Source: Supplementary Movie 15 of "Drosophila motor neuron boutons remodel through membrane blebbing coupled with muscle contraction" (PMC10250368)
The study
The authors film motor neuron terminals on the body-wall muscles of semi-dissected, unanaesthetised third-instar Drosophila larvae, and ask how already wired neurons add new synaptic boutons (round swellings of the axon terminal). Acute activity is usually evoked with pulses of high-potassium saline before filming.

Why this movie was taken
It is part of the description of non-muscle myosin II during bouton formation. Both panels show the same field in greyscale. Left, labelled Membrane: neuronal shape, from cytosolic mCherry driven in motor neurons (DVGlut-LexA), so it fills the cell despite the label. Right, labelled Myosin II: GFP-tagged Spaghetti squash, the myosin regulatory light chain, in a Sqh-null background; it is not restricted to neurons, and myosin II is also abundant in muscle and trachea. The opening arrow marks the authors' site of interest. The printed clock, read as min:s, runs 00:00 to 09:36, about 12 s per frame. The movie's caption does not state the stimulation (probably high potassium); no scale bar is drawn.

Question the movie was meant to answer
How does myosin II signal at the marked site relate, in place and time, to any change in the shape of the terminal?

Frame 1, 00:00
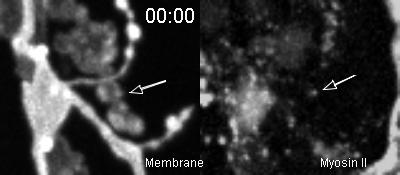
These are living motor axon terminals on a larval body-wall muscle. The motor neuron's axon branches over the muscle and swells at intervals into boutons, which release glutamate; cytosolic mCherry shows a thick branching trunk, thin neurites beaded with small bright boutons, and larger, dimmer lobed swellings. The difference in brightness may mean two types of motor neuron share this muscle, or only differences in mCherry content and depth. As the larva grows, terminals add boutons to keep the muscle adequately driven, and strong activity can trigger additions within minutes (PMC6709223).

The experiment asks whether actomyosin contraction helps drive that addition. Myosin II pulls on actin filaments, so it could squeeze cytoplasm outward by raising pressure, weaken the cortex locally, or constrict a neck. The muscle could also generate the force, and tagged Sqh cannot separate the two, because it labels both cells.

At the start, the arrow marks the edge of a small, dim bouton in a short chain, next to a thin neurite, with no outgrowth there yet. Sqh already forms a small but distinct punctum inside this bouton, in the half that faces the marked edge. It is stronger around the trunk's branch point, and lines the beaded neurite, while the intense band beyond the terminal has no mCherry counterpart and is probably muscle or trachea.

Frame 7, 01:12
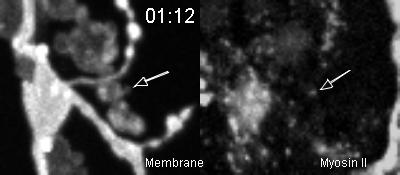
The marked bouton seems to have begun a small outgrowth. A dim, mCherry-filled bulge shows on its free side, away from the trunk, from about 00:24 to 00:36, and is still there at 01:12. Because mCherry is cytosolic, the neuron's own cytoplasm is filling it, so the axonal membrane is being pushed or pulled out there. The bulge is faint, either because it is still thin or because it lies partly out of the focal plane. The neighbouring boutons and neurites keep their shape, which argues for a local event rather than a shift of the whole muscle.

The Sqh punctum was there before the bulge and stays through its appearance, inside the parent bouton and roughly in line with the outgrowth, not at its tip. It neither builds up nor disappears: its brightness holds steady to 00:48, then is about 15% lower at 01:12. In other blebbing cells, myosin II accumulates in the cortex before a bleb starts (PMC9037949), so a pre-existing focus could be weakening or squeezing the cortex here. The punctum could equally belong to the muscle, and so far only its position and its earlier presence link it to the outgrowth.

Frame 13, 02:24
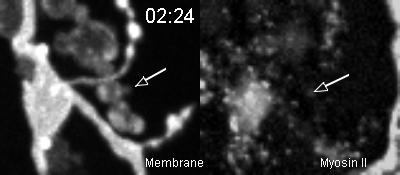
The outgrowth on the marked bouton has stalled rather than grown or retracted. A dim mCherry-filled bulge stays on the bouton's free side through 02:24, with no clear gain in size and no neck separating it from its parent. Some axonal cytoplasm has therefore stayed in it for over a minute, so it is unlikely to be a passing flicker of the membrane, but nothing yet shows it will become a bouton.

The Sqh punctum fades to roughly half its starting brightness by about 01:36 to 02:24. This cannot be read as myosin leaving the site, because other structures are fading over the same interval: a Sqh spot beyond the trunk falls by nearly half, Sqh over the large lobed swelling weakens, and a dim axonal profile on the far side of the trunk loses mCherry. The imaged depth is probably drifting, and the punctum may simply be slipping out of the plane. Whether the stalled bulge needs local myosin to hold it out is therefore open; residual pressure, actin or the unseen punctum could each do so.

Near the trunk's branch point, Sqh remains strong without a matching change in the trunk's shape.

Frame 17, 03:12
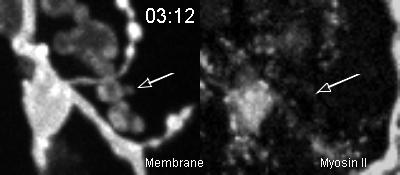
The outgrowth on the marked bouton is extending again. Its mCherry is still a vague bulge at 02:36 and 02:48, but by 03:00 and 03:12 it forms a small, rounded knob with about twice the earlier bulge's area, reaching slightly farther from the parent. More axonal cytoplasm has probably moved into the tip, the first step expected of a budding bouton, though no real neck is visible yet. The imaged depth keeps drifting: neighbouring dim boutons dim and change outline, so part of the gain may come from viewing the knob at another level.

Sqh is near background at the knob and its base, but this is weak evidence against myosin. The punctum faded along with other Sqh spots and dim axonal profiles, several of which are now also largely lost, so a focus lying at the starting depth would no longer be seen. Pressure from actomyosin in the terminal or from the muscle could be pushing cytoplasm into a spot of weakened cortex, and local actin assembly is another possibility; the movie does not distinguish these. The strong Sqh patch at the branch point persists without an obvious change in the trunk's shape.

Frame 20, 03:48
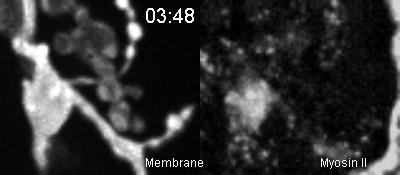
The marked bouton's knob has lengthened into a blunt, stubby outgrowth. At 03:24 and 03:36 it keeps about the reach it had at 03:12, although the arrow overlaps its tip. By 03:48 it extends clearly farther from the parent as a short, slightly bent finger, only a little wider at its tip than at its base and equally filled with mCherry, so a distinct neck has not yet formed. Its area has more than doubled since 03:12, and most of that advance falls in the last 12 s or so. The neighbours are still dimming as the imaged depth drifts, but none gains a new process, so the drift alone is unlikely to explain this one.

A pause followed by rapid extension resembles blebbing in other cells, where pressure drives cytoplasm through a weak cortex; that is probably happening here. The stubby shape at this moment would also suit actin-driven protrusion, and new boutons on these terminals can start from filopodia (PMC6709223). Sqh shows no rise at the outgrowth or its base, only faint haze. The plane has drifted too far from where the punctum was seen to say whether it is still there, so the absence does not exclude local myosin.

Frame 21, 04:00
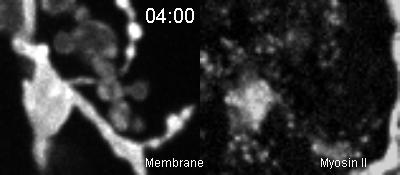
The outgrowth is inflating into a bud. Between 03:48 and 04:00 the stubby finger becomes a fuller, rounder sphere, about the size of the neighbouring boutons and farther from its parent, now joined by a link clearly narrower than itself. Its outline area nearly doubles in this one 12 s step, so lengthening and swelling are successive stages of the same emergence.

More axonal cytoplasm has entered through the link, and rounding up on a neck suggests that internal pressure is stretching the membrane evenly, as in a bleb; a purely actin-driven filopodium would more likely stay thin and pointed. The parent bouton does not visibly shrink, so the volume is probably small or drawn from farther along the terminal.

No Sqh focus or ring is seen at the bud, its neck or inside the parent. The drift in depth is at its greatest here, however: a Sqh spot beyond the trunk and a dim axonal profile that were clear at the start are now almost gone. This frame therefore cannot tell whether the earlier punctum was still present while the bud filled. The branch-point patch persists in a trunk of unchanged shape.

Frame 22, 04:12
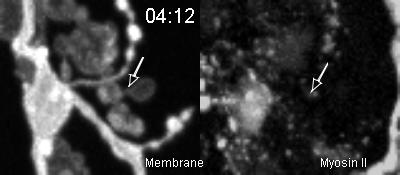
The bud appears larger, and the Sqh punctum is visible again in the parent bouton behind it. The imaged depth changes abruptly at this step: in both channels much of the field switches at once, and the Sqh spots, the lobed swelling and the dim axonal profiles that had faded return much as they were at 00:00. The stage was probably refocused, or the muscle moved in depth. The mCherry-filled sphere is wider and reaches farther than at 04:00, but this step mixes real inflation with the new viewing level, and so cannot give a growth rate.

The returning arrow marks the Sqh punctum. It lies where it was at the start and is nearly as bright, inside the bud-facing half of the parent and in line with the bud's neck. It is most simply the same structure, hidden while the plane drifted, rather than myosin newly gathered after the bud emerged. A focus present before the bulge and still there behind the bud fits a lasting role at the base, such as pulling on the parent's cortex or raising pressure behind the neck. Its level during the emergence itself was not observed, and a muscle origin remains possible.

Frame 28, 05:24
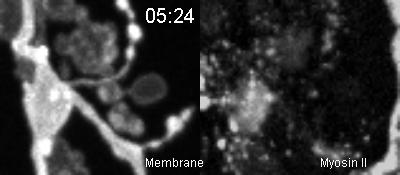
The bud is inflating into a large bouton-like sphere while keeping a narrow neck. Its mCherry-filled profile widens at every step, fastest up to about 05:00 and roughly half as fast after, until it is broader than its parent, with a teardrop end tapering into a clear stalk. The imaged depth is now much steadier and the neighbouring boutons barely change, so this growth is real. Cytoplasm is probably still being driven through the neck under pressure, though the parent does not visibly shrink. The bud's mCherry is about half as bright as its parent's, with a brighter rim, and it hardly dims as the bud grows, so new cytoplasm must be arriving with the added area.

The Sqh punctum persists, flickering but at nearly constant brightness to 05:24. It stays inside the parent's bud-facing half as the bud expands away. A very faint, even Sqh haze also builds up across the bud from about 04:24, with no rim or focus; a much brighter mCherry-filled neurite nearby shows almost none, so it is not leakage of the mCherry signal. Some neuronal myosin is therefore probably entering with the cytoplasm. Punctate myosin in the parent could stiffen its cortex or sustain pressure, but no contractile ring is resolved at the neck, and a muscle origin for the punctum remains possible.

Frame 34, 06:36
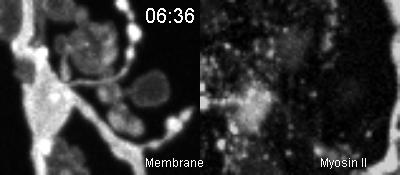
The new bud keeps growing at a steady pace. Its mCherry outline gains about a quarter in area from 05:24 to 06:36, as much per frame as just before, with the narrow neck intact. Inflow is therefore slower than in the first minute after emergence but has not stopped. From 05:48 the far side is slightly angular rather than evenly round, which suggests uneven resistance from the bud's cortex or from the muscle surface. The bud neither retracts nor collapses, so it now resembles an added bouton, although synaptic function is not shown.

The Sqh punctum stays inside the parent's bud-facing half through 06:36 without intensifying. Persistent local myosin thus accompanies steady growth, but its brightness does not follow the growth rate, which has fallen by half since the first minute. The faint Sqh haze over the bud strengthens to about twice the surrounding background by 06:00 and then holds, filling the bud's outline evenly. This probably reports diffuse neuronal myosin in its cytoplasm; no cortical shell is visible.

Beside the trunk, a dim spindle that was already present brightens between 05:36 and 05:48 and shows a thread toward the lobed swelling. Because other dim profiles change in the same step, a small shift in depth probably brought this neurite into focus. The trunk barely changes.

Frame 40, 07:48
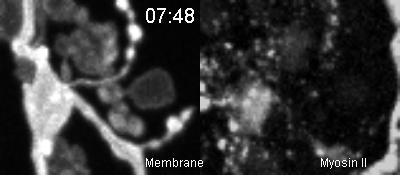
The new bud is still enlarging at the same steady pace. Its mCherry outline gains a little over a fifth in area over 72 s, widening by roughly a tenth in small steps that mostly carry the far side outward, while the narrow neck stays attached to the parent. Its contour remains angular rather than evenly round, with one corner on the far side becoming more marked, so its cortex or the muscle surface is probably yielding unevenly. Cytoplasm is still entering: the bud's mCherry brightness hardly falls as the area grows, and neither the parent nor its neighbours visibly shrink, so the supply probably comes from farther along the terminal.

The Sqh punctum persists in the bud-facing half of the parent without clearly strengthening, and the faint haze fills the enlarging bud with no resolved rim. The branch-point patch shows only shifting texture while the trunk keeps its shape. Beside it, the spindle and its thread to the lobed swelling dim gradually, as they did before the last shift in depth; slow drift out of focus explains this more simply than retraction.

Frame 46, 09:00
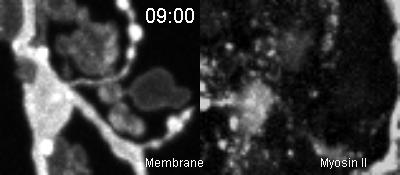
The new bud is now budding itself. A blunt secondary lobe breaks out of its far side by 08:12, from the corner that had become sharper, and lengthens in each frame to 09:00, with a shallow waist separating it from the main sphere. The lobe carries the same dim mCherry and continuous rim as the bud, so it is filled with axonal cytoplasm. One patch of cortex or surrounding matrix probably gave way, so that pressure drove cytoplasm there rather than widening the whole sphere. The main sphere almost stops widening but does not shrink, and the whole outline gains area nearly twice as fast as before, with mCherry brightness almost unchanged. The lobe is therefore filled by new inflow through the neck, not only by contents shifting out of the sphere. Local actin-driven protrusion remains possible.

The Sqh punctum stays inside the parent's bud-facing half and only flickers, while no Sqh focus appears at the lobe or its waist; only the faint diffuse haze extends with the bud. Punctate myosin therefore remains behind the original base, more than one bud-length from the new protrusion, where it could at most act remotely through pressure. The spindle beside the trunk dims further, probably by defocus.

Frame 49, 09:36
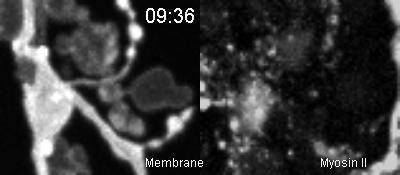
The secondary lobe is slowing. From 09:00 to 09:36 its tip gains only about as much as it did in a single frame earlier, and it becomes blunter and a little fuller, while the main sphere nearly keeps its size and its narrow neck to the parent. Inflow of axonal cytoplasm into the weak patch is therefore falling, though the outline still gains a little area, and the bud ends as a dim, two-lobed swelling that has not retracted during the movie. Whether it matures into a working synapse is not shown.

The Sqh punctum remains in the bud-facing half of the parent, with no focus at the lobe or its waist, and the faint haze still fills the bud. The branch-point patch changes only in internal texture, within its usual flicker, and the trunk holds its shape.

Across the movie, the Sqh punctum was present before any outgrowth, was lost from view with other structures as the imaged depth drifted, and was back at the same place and nearly the same brightness once they returned at 04:12, then persisted through inflation and lobe formation. That fits a lasting myosin focus behind the site of budding. Its behaviour during the emergence was not seen, and the movie does not establish that neuronal myosin drove the budding; muscle contraction remains possible.

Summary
Motor axon terminals can add boutons by pushing out new swellings, and cytosolic mCherry shows axonal cytoplasm filling them. Here, a small bouton beside the trunk formed a faint bulge by 00:24–00:36, which stalled, then became a small knob by 03:00. Between 03:36 and 04:00 it lengthened into a stubby finger and rounded into a bud on a narrow neck. The bud inflated quickly until about 05:00, then at about half that rate, steadily to 08:00, and became wider than its parent. From 08:12 a second lobe broke out of its far side, total growth sped up again, and the lobe slowed by 09:36. Neither the bud nor its lobe retracted.

Rapid rounding with a later weak-spot breakout resembles pressure-driven blebbing in other cells, and that is probably the mechanism. Pressure could come from actomyosin in the axon or from muscle contraction; local actin assembly is not excluded. A Sqh punctum in the bud-facing half of the parent was present before any outgrowth and from 04:12 to the end. Between about 01:36 and 04:00 it faded, but the imaged depth was drifting then, so its level during emergence is unknown. Maturation into a working synapse was not shown.

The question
The movie answers partly. In place, the punctum lies inside the parent, behind the base and in line with the outgrowth (00:00, 04:12, 06:36, 09:36); it does not follow the expanding bud or mark the secondary lobe. A much fainter, even Sqh haze does fill the bud from about 04:24 and spreads with it, probably diffuse neuronal myosin. In time, the punctum precedes the bulge and holds nearly steady to 01:12. Its later fading is shared by about a third of the other Sqh spots and by dim axonal profiles; most of these return with it in one step at 04:12, so it is most simply one lasting structure that left the plane. From 04:12 it persists without tracking growth rate. A myosin focus behind the site before budding fits reports from other cells of myosin gathering where blebs start (PMC9037949), but no surge or ring was seen. One site, a depth gap at the critical moment and Sqh in muscle leave cause and cell of origin unresolved.

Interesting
First, the bud outgrows its parent, which does not visibly shrink, and its mCherry, about half as bright as the parent's from the outset, falls only about a tenth while its outline grows almost fourfold after 04:12. Progressive dilution by water is therefore unlikely; cytoplasm probably comes from elsewhere in the terminal, and the bud may be dim because it is thin or out of focus. The size difference is clear, its source a guess. Photoactivating a tracer in the parent or the trunk, with z-stacks, would test this.

Second, the bud buds again at 08:12, after its contour becomes angular, and total growth nearly doubles in rate while the main sphere almost stops widening. One patch of cortex or surrounding matrix may yield first and relieve the resistance to inflow. The lobe and the faster growth are clear, the cause moderately likely. Imaging neuronal actin and a membrane–cortex linker, then weakening the cortex locally, would test it.

Third, the Sqh punctum keeps one place and nearly one brightness on either side of the depth gap. It may mark a lasting site that predisposes the bouton to bud, or simply muscle myosin. That it is one structure is likely, its role a guess. Neuron-only tagged Sqh, followed at many budding and silent boutons in z-stacks, would tell.

